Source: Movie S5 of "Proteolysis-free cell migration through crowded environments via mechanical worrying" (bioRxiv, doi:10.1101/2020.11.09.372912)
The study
The authors embed melanoma cells in soft, dense, fibrous collagen I gels, image them in 3D by light-sheet microscopy far from any stiff surface, and study how rounded cells covered in blebs (rounded surface protrusions) behave there and what signalling does in them.

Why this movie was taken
It is part of the description of PI3K signalling in these cells. One melanoma cell in collagen expresses GFP-AktPH, a biosensor for the products of PI3K. The cell outline in each 3D light-sheet volume was computed as a surface, and the local GFP-AktPH intensity near the surface was painted onto it. Colours run from dark blue through white and yellow to red; red is presumably high and blue low, but the colour scale is in a separate figure and is not shown here. Collagen is not shown. Single panel, fixed view. No drug treatment is stated for this movie; the exact cell line is not named. Frame interval and scale are not given; about 42 distinct time points.

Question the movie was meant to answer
How is the PI3K signal distributed over the cell surface, and how do that distribution and the surface shape change over time?

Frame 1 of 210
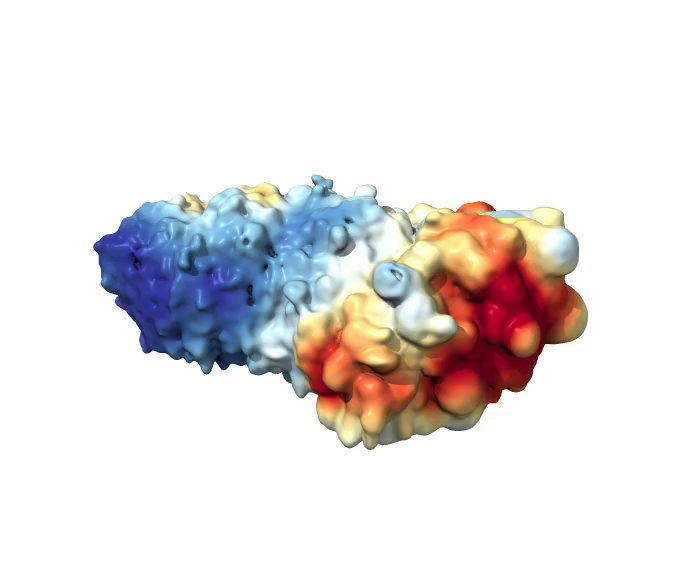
A single melanoma cell in soft collagen is already strongly polarised, with PI3K signalling apparently concentrated at its broader, blebbier end. PI3K phosphorylates the membrane lipid PIP2 to PIP3. GFP-AktPH binds PIP3 and its product PI(3,4)P2, so it moves from the cytosol to membrane where PI3K has been active.

Blebs are known to form when actomyosin contraction pressurises the cytoplasm and membrane separates from, or bursts through, the actin cortex; a new cortex then assembles and usually pulls the bleb back. In other migrating cells, PI3K products can recruit activators of Rac and Arp2/3-driven actin assembly, so the signal might shape protrusion as well as mark it.

Here the high-signal end carries large, rounded, bulbous blebs, while the opposite end tapers, has only fine bumps and has the lowest biosensor level, with a graded transition between them. Within the active end the signal is patchy: it peaks on the cell body and around bleb bases, and several bleb tips are lower. Thin protrusions hold less cytosolic probe, which could contribute to that difference.

The movie will test whether this polarity persists while individual blebs turn over. One frame cannot show whether this end leads migration or whether it is digging into collagen, which is not displayed.

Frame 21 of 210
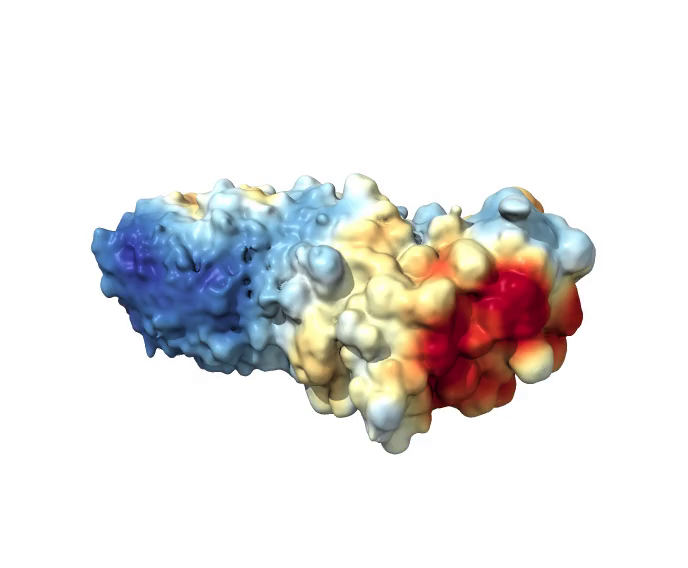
The cell keeps its polarity while its blebs turn over quickly, so the PI3K-active domain outlasts the protrusions it carries. Large blebs at the active end change shape and position between successive time points, too fast to follow most of them individually, yet the strongest GFP-AktPH patch stays on the same face of that end. Because PIP3 diffuses in the membrane and is degraded by phosphatases, a lasting patch probably needs continued local PI3K activity.

The domain also narrows. A second high-signal area, on the side nearer the cell's middle, drops to intermediate early and does not recover, while the upper shoulder falls to low signal as big, rounded blebs come and go there. Several bleb tips again read lower than their bases, perhaps because newly expanded membrane has not yet acquired PIP3, or because blebs hold less probe.

The tapered end stays low and finely textured. The cell has not clearly advanced.

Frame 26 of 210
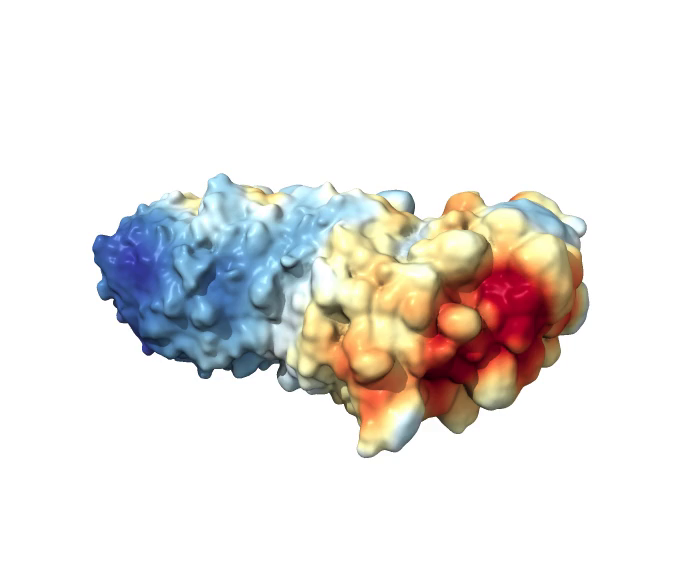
The PI3K-active domain keeps its core while its margins shift, over what is probably a single time point. The strongest GFP-AktPH patch stays on the same face of the active end, somewhat smaller. Around it, signal rises to moderately high at the base of the lower lobe nearer the cell's middle and recovers to intermediate over much of the upper shoulder, but falls on blebs at the far edge. The narrowing I described earlier therefore looks more like fluctuation at the margins than steady confinement.

Blebs are remodelled throughout. A rounded one now stands within the strong patch and others project from its lower edge, each with a tip lower than its base. This fits PIP3 production on the underlying cell body with a lag or dilution in expanding bleb membrane, though less probe in thin protrusions remains possible. A bulky mid-body bleb is gone, and the tapered end stays low, so local bleb turnover does not disturb the overall polarity.

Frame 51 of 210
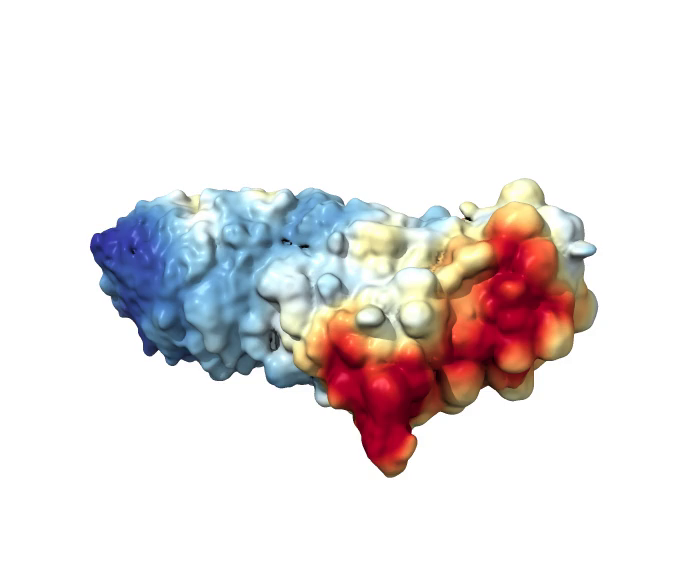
The cell builds a second strong PI3K domain within the active end, at first partly at the expense of the original one. On the lower lobe nearer the cell's middle, GFP-AktPH jumps in the first step, eases, then strengthens again from the tip until most of the lobe is high. As the lobe first brightens, the high-signal area on the original patch shrinks by about two-fifths; it regrows as the lobe eases, and finally spreads toward the upper shoulder, with both strong at the end. Shared activators or probe could link the first opposite change, but one such exchange may be chance. Signal between the two domains varies and ends intermediate, so PI3K activity is probably reinforced locally rather than rising evenly across this end.

The lower lobe also becomes more pointed and extends slightly. Its narrow tip is now high, so thinness alone cannot explain the low signal on blebs; small rounded blebs just above it remain low, perhaps with newly expanded membrane. PI3K products may promote actin-driven extension here, or contact with unseen collagen may stimulate PI3K. The tapered end stays low and in place.

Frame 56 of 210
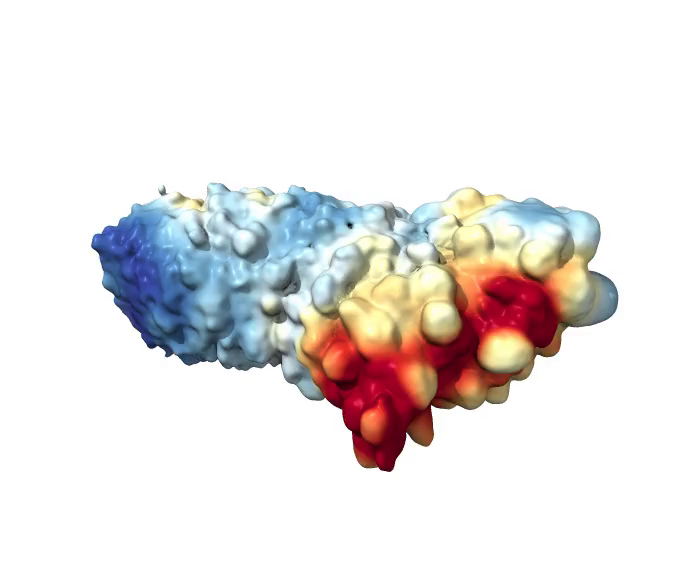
The active end now has an almost continuous PI3K-active belt along its lower face, as high GFP-AktPH fills the cleft between the two domains. PI3K may have become active in the cleft, or PIP3 may have spread in from both sides; one step, probably a single time point, cannot separate these.

The original patch meanwhile loses its recent spread toward the upper shoulder, where broad blebs now read low to intermediate. That extension was therefore brief, while the patch's core persists. Loss this fast fits phosphatases clearing PIP3 once local PI3K activity falls, or dilution as new bleb membrane expands.

A large rounded bleb at the patch's lower edge is intermediate above a strong base, and a bulky bleb at the far edge is low, again suggesting that signal on blebs lags behind the cell body. The lower lobe stays high and sprouts several short projections, but its tip has not advanced further. The tapered end remains low.

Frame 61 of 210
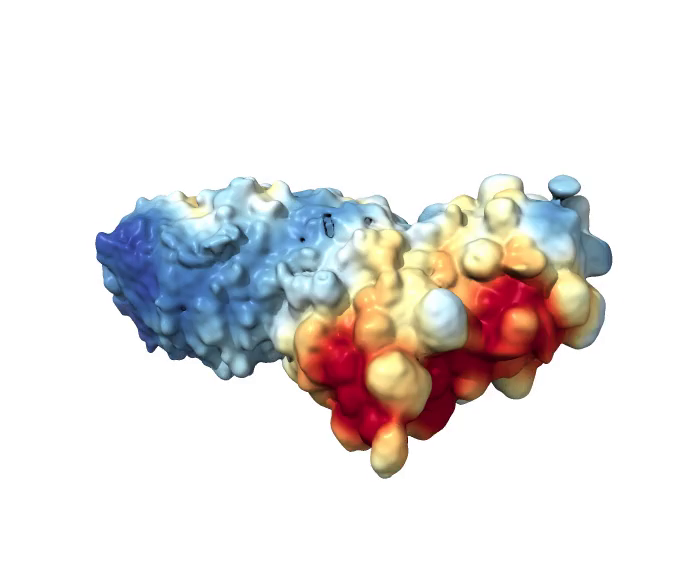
The PI3K-active belt holds along the lower face of the active end while the blebs on it are replaced or reshaped, again showing that the domain outlasts its protrusions. GFP-AktPH stays high on the lower lobe, through the cleft and on the original patch, so the joining of the two domains was not a one-step flicker.

The lower lobe loses its pointed, high-signal tip. Rounded blebs with intermediate signal now project from its face and end, above a high base, so any directed extension there has stalled or given way to blebbing. A bleb beside the cleft is larger and lower than the one there before, whereas the bleb on the original patch is smaller and higher. If these are the same blebs, expansion may dilute PIP3 and retraction restore it, but one step cannot confirm their identity.

Signal recovers modestly on the shoulder nearest the patch; the far corner and tapered end stay low.

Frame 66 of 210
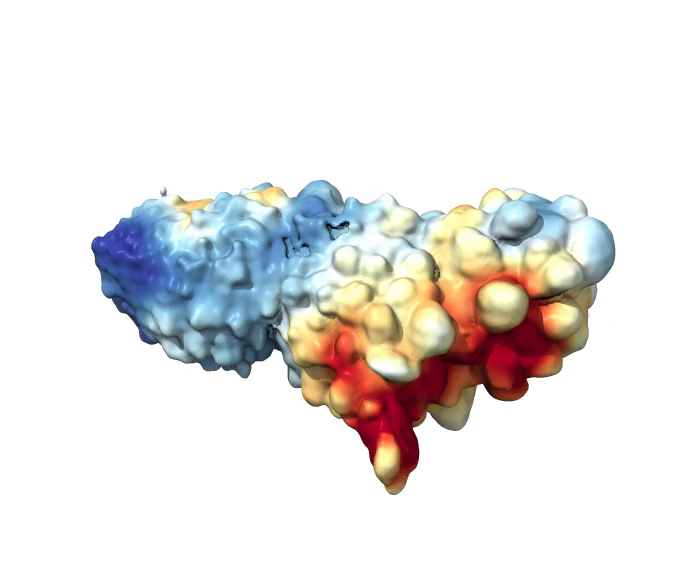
The cell resumes extending its lower lobe, now as a narrow projection with strong PI3K signalling along most of its length. GFP-AktPH falls to intermediate on much of the lobe's flank toward the cell's middle but stays high in the projection and cleft, so the signal concentrates where the lobe extends. The pause I described last time was therefore brief. The projection reaches slightly beyond the earlier bleb, with lower signal at its extreme tip and on a small bulge along it. PI3K products may support actin assembly here, but pressure-driven outflow or unseen collagen shaping the lobe could also explain it.

The belt persists through the cleft to the original patch, whose strongest part now lies lower. A large rounded bleb with intermediate signal occupies its upper part, ringed by high signal at its base, again consistent with dilution or delayed PIP3 accumulation in expanding membrane. Low-signal blebs bulge from the far shoulder, and the tapered end stays low and in place.

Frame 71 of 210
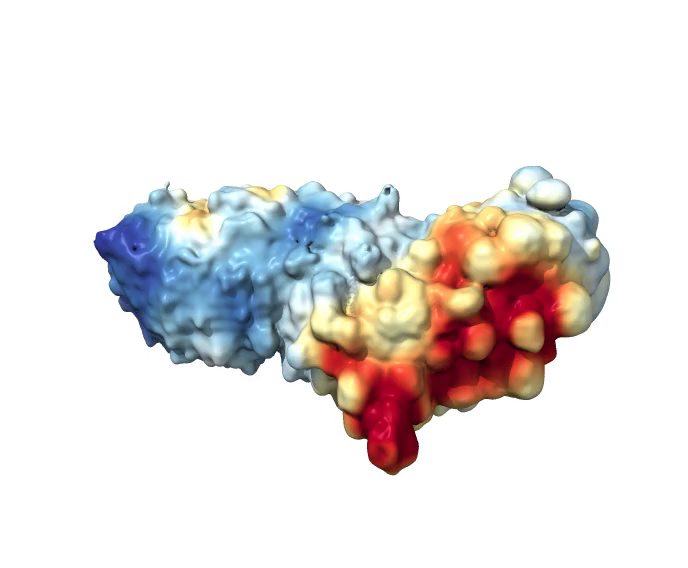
The cell enlarges its PI3K-active domain on the original patch: high GFP-AktPH now covers more of that face and climbs in a broken band toward the upper shoulder, where low-signal membrane becomes intermediate. The shoulder has gained and lost signal before, so this may be another fluctuation at the margin. The large bleb on the patch has gone or shrunk, and smaller blebs now stand on a strong base with lower tips. Retraction could add to the spread by exposing or condensing PIP3-rich membrane, but the gain extends well beyond that one bleb site.

The narrow projection shortens slightly and thickens, while its tip rises from intermediate to high. Strong PI3K signalling therefore does not guarantee net extension. The lower tip earlier may have reflected newly expanded membrane, with PIP3 catching up as growth stopped. Above it, separate blebs give way to a broad, lumpy swelling with intermediate signal.

Low-signal blebs bulge from the top of the far shoulder, so blebbing does not need high local PI3K signal. The tapered end stays low.

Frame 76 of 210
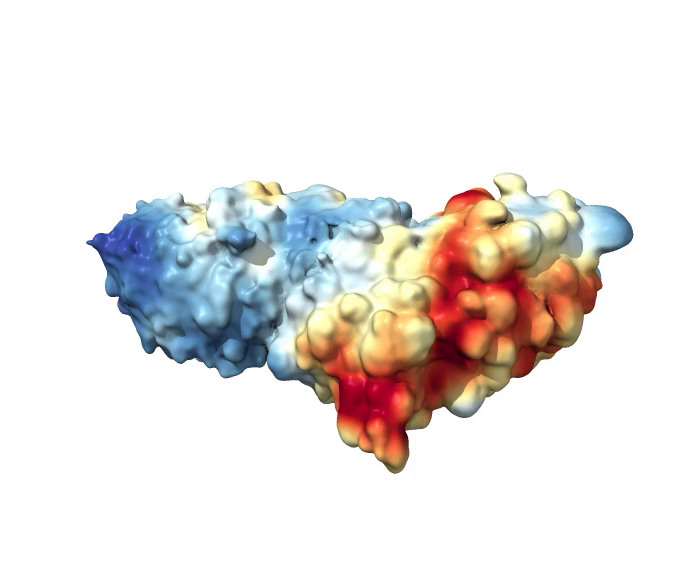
The cell redistributes PI3K signalling within its active end rather than simply adding more. The band toward the upper shoulder becomes higher and more continuous, and a rounded bulge at the top is now high, so the spread in my last note strengthened over this step. Meanwhile the outer half of the original patch eases from its peak to moderately high, while moderately high signal reaches the far edge. PIP3 could be spreading and being degraded there, or PI3K activity itself could be shifting; the surface map cannot separate these.

The narrow projection gives way to a broader, high-signal stump with several short, lower-signal projections. Its furthest reach barely changes, again showing that strong signalling does not guarantee net extension.

A large low-signal bleb now bulges from the far shoulder, and another low-to-intermediate one from the lower edge, below strong membrane. The latter again fits dilution or delayed PIP3 accumulation in new bleb membrane. The tapered end stays low.

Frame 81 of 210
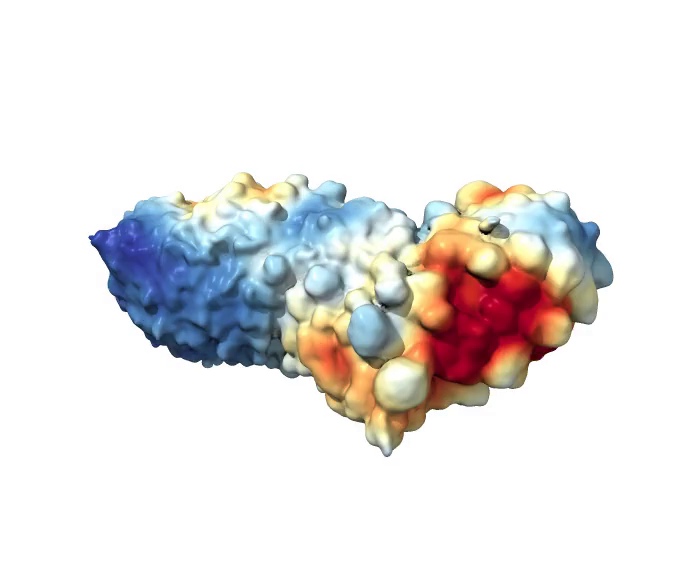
The cell concentrates its PI3K signalling back onto the original patch while the lower lobe loses its strong domain. GFP-AktPH now forms one broad, high area across the patch face, whereas the lobe falls to intermediate with a single moderately high spot, breaking the belt that linked them. The two domains can therefore rise and fall separately. They may compete for shared activators or probe, but independent local fluctuations would look the same.

The lobe's high-signal stump shrinks to a small, pointed, low-to-intermediate tip that reaches slightly less far. Signal and extension drop together here, though which fell first is unresolved. Large rounded blebs with low to intermediate signal now stand on the lobe and beside the cleft, fitting new membrane with little PIP3 yet.

The strongest patch carries only low humps, with larger, lower-signal blebs around its margin, so retraction of blebs may have helped make the signal continuous. The band toward the upper shoulder has eased, another transient spread. The tapered tip stays low.

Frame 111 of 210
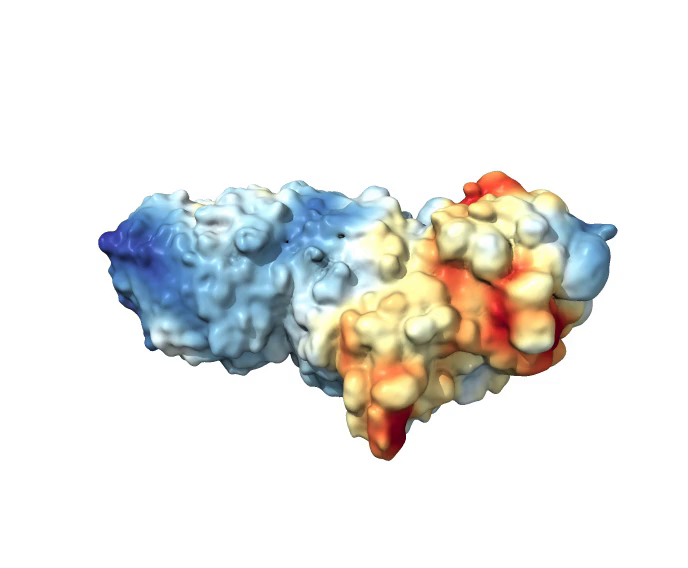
The cell keeps two PI3K-active sites at its active end, but each rises and falls on its own schedule. On the original patch, GFP-AktPH forms its broadest, most uniform area early on, when that face carries only low humps. The patch then fragments as low-to-intermediate blebs reappear on it, and ends as narrow strong areas between them. Expanding blebs may dilute PIP3, but the patch also weakens during a later, fairly smooth phase, so local PI3K activity probably falls too.

The lower lobe at first regains only moderately high signal behind a low tip, then falls back to its weakest level of this stretch. It recovers for two steps, strong in a narrow band and then moderately high, dips again, and ends with a very high, narrow tip. The lobe's loss was therefore not permanent, but recovery comes in weak, brief pulses. The lobe and patch sometimes change oppositely but are also both raised together, which argues against strict competition. The lobe's reach barely changes, so these pulses do not produce sustained extension.

The tapered tip stays lowest and draws in slightly, while the flank behind it rises modestly but remains low.

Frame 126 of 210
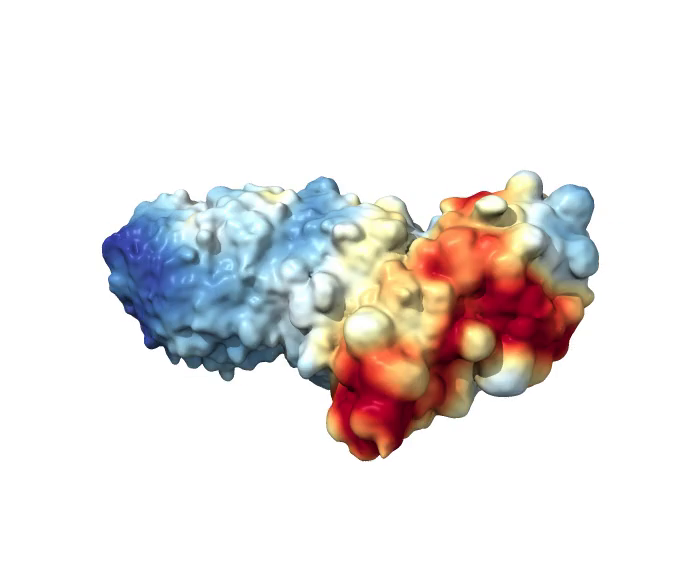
The cell strengthens both PI3K-active sites at once, and by the end they nearly rejoin into a belt. On the lower lobe, GFP-AktPH spreads from part of the narrow tip to the whole tip and stays high at each step. Meanwhile the lobe becomes blunter and broader, with short projections, but reaches no further. Sustained PI3K activity here accompanies widening rather than elongation; it could support actin assembly, though pressure or unseen collagen could also shape the lobe.

The original patch stays fragmented until the last step, then becomes a broad, very high area continuous with the strengthening upper-shoulder band and the cleft. Both sites peaking together further weakens strict competition. Some blebs subside on the patch as it fills in, but signal also rises well beyond them, so local PI3K activity probably increases.

A rounded intermediate bleb and a larger low one still stand out against the strong membrane, again fitting dilution or delayed PIP3 accumulation. The tapered tip stays lowest; a modest rise on its upper flank lasts one step.

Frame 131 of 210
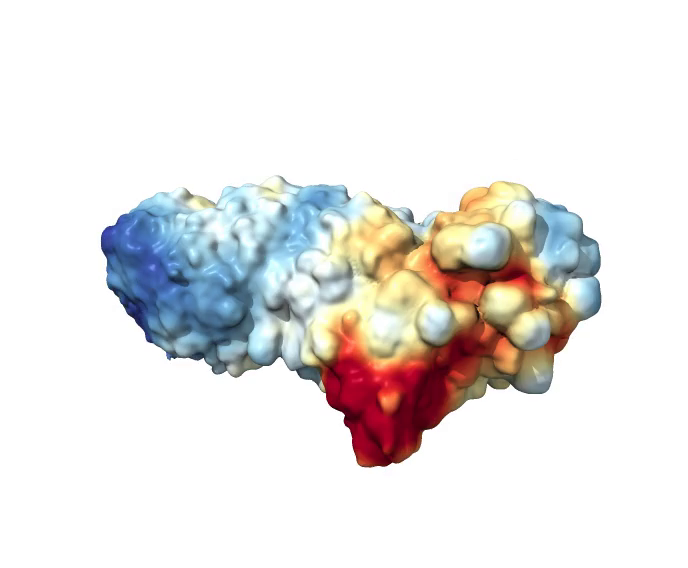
The cell shifts its strongest PI3K signalling to the lower lobe while the original patch breaks up under new blebs. Very high GFP-AktPH now covers almost the whole lobe from tip to base and continues into the cleft. The lobe's rounded, lower-signal bulges give way to a smoother, tapered wedge with one small projection, and its reach increases only slightly. Bleb retraction could remove low-signal membrane, but the signal also rises across the lobe's broad base, so local PI3K activity probably increases. The smoother shape might reflect actin assembly replacing blebbing, though actin is not shown.

On the patch, several large blebs appear or enlarge within this step, with intermediate sides and low tips, while strong signal remains in the gaps between them. That pattern again fits dilution or delayed PIP3 accumulation in expanding membrane. The exposed gaps are also mostly below their earlier peak, so activity there may have fallen too. The upper-shoulder band weakens, and the tapered end stays lowest.

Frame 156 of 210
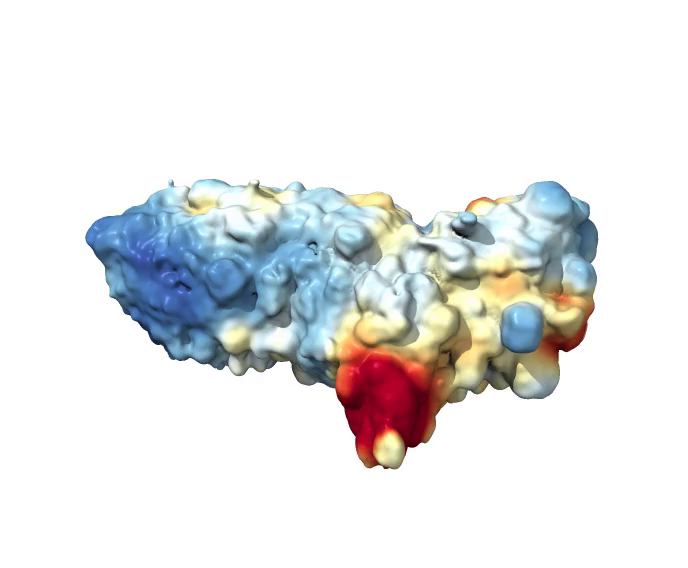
The cell confines its strongest PI3K signalling mainly to the lower lobe, while the original patch fades in steps. GFP-AktPH stays very high on the lobe at every time point here, making this its longest strong phase so far, yet the lobe keeps about the same breadth along its body, only its end becoming narrower, and its reach barely changes. Sustained PI3K activity therefore does not drive net elongation or widening here, though it might help maintain the lobe.

On the original patch, a strong band beside the cleft weakens, a smaller core briefly recovers, and the face ends mostly intermediate, with high signal left near the far edge. Because exposed membrane between blebs falls too, bleb dilution alone is unlikely to explain the loss; reduced PI3K activity or faster PIP3 removal probably contributes.

Lower-signal blebs come and go at the lobe's tip and base, showing that even this domain does not fill new blebs immediately. The tapered end stays lowest but becomes pointed and extends slightly, so that shape change occurs without high local PI3K signal; pressure or collagen tension are possible causes.

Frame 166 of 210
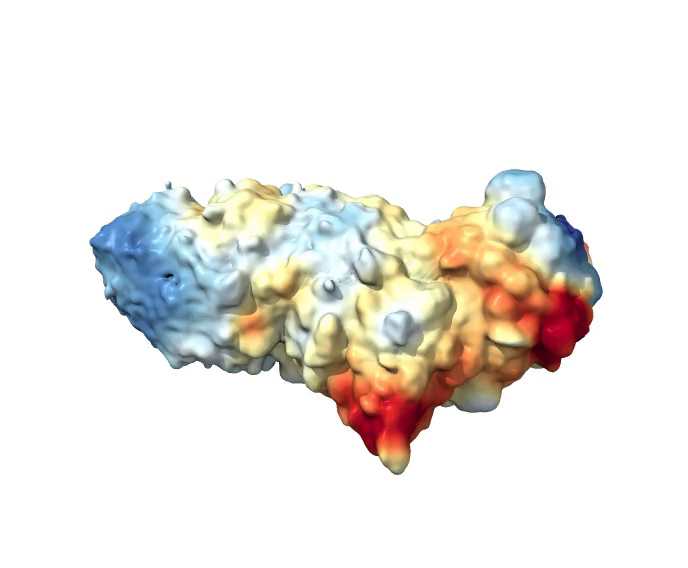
The cell reactivates PI3K on its original patch, so the fading in my last note was another pulse. GFP-AktPH first strengthens around the far edge as the large low-signal bleb on the face disappears. It then forms a compact, very high area there, with moderately high signal reaching the upper shoulder and, through the cleft, the lower lobe. Bleb loss may help, but the gain extends far beyond that site, so PI3K activity probably rises.

The lower lobe is blunt and almost uniformly high at first. It then tapers again, with weaker signal on its flanks and an intermediate tip, and gains little reach.

Beside the far-edge patch, the bulging shoulder falls as low as the tapered end. This steep boundary suggests localised PIP3 production and removal, though low-signal blebs could sharpen it.

A small third focus also strengthens, on the lower flank of the mid-body just behind the tapered end, rising from intermediate to moderately high. It is separate from both main sites, so PI3K may become active locally outside the active end. In the last step the mid-body around it rises to intermediate and the tapered end rises slightly, while its tip loses a small knob but keeps its reach. Activity may have spread, but a shift in whole-cell intensity could contribute.

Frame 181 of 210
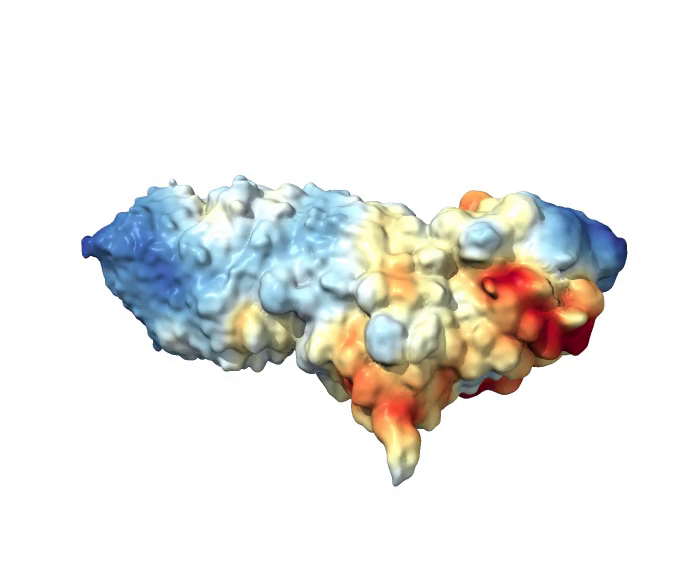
The cell lets PI3K signalling fall on its lower lobe while keeping it on the original patch. On the lobe, GFP-AktPH drops sharply in the first step, ending the long strong phase, and remains high mainly at the base of its narrow projection. That projection dips, then reaches furthest for this stretch and thins, with a low tip, so elongation here accompanies falling signal. Stretching may dilute PIP3, or pressure may drive new membrane out ahead of its production.

The original patch keeps a strong core throughout, though its shape shifts as blebs with lower-signal tips grow and disappear on it. A strong area also shows along the underside between patch and lobe, so the active region continues onto membrane largely hidden in this view.

The far shoulder and tapered end both finish slightly extended yet very low, again showing protrusion without strong local PI3K signal. The broad mid-body rise in my last note reverses, largely returns, then falls again, so it was probably fluctuation rather than steadily spreading activity. The small focus on the mid-body's lower flank behaves differently: it stays moderately high through the first two steps and eases only in the last, outlasting the fluctuation around it.

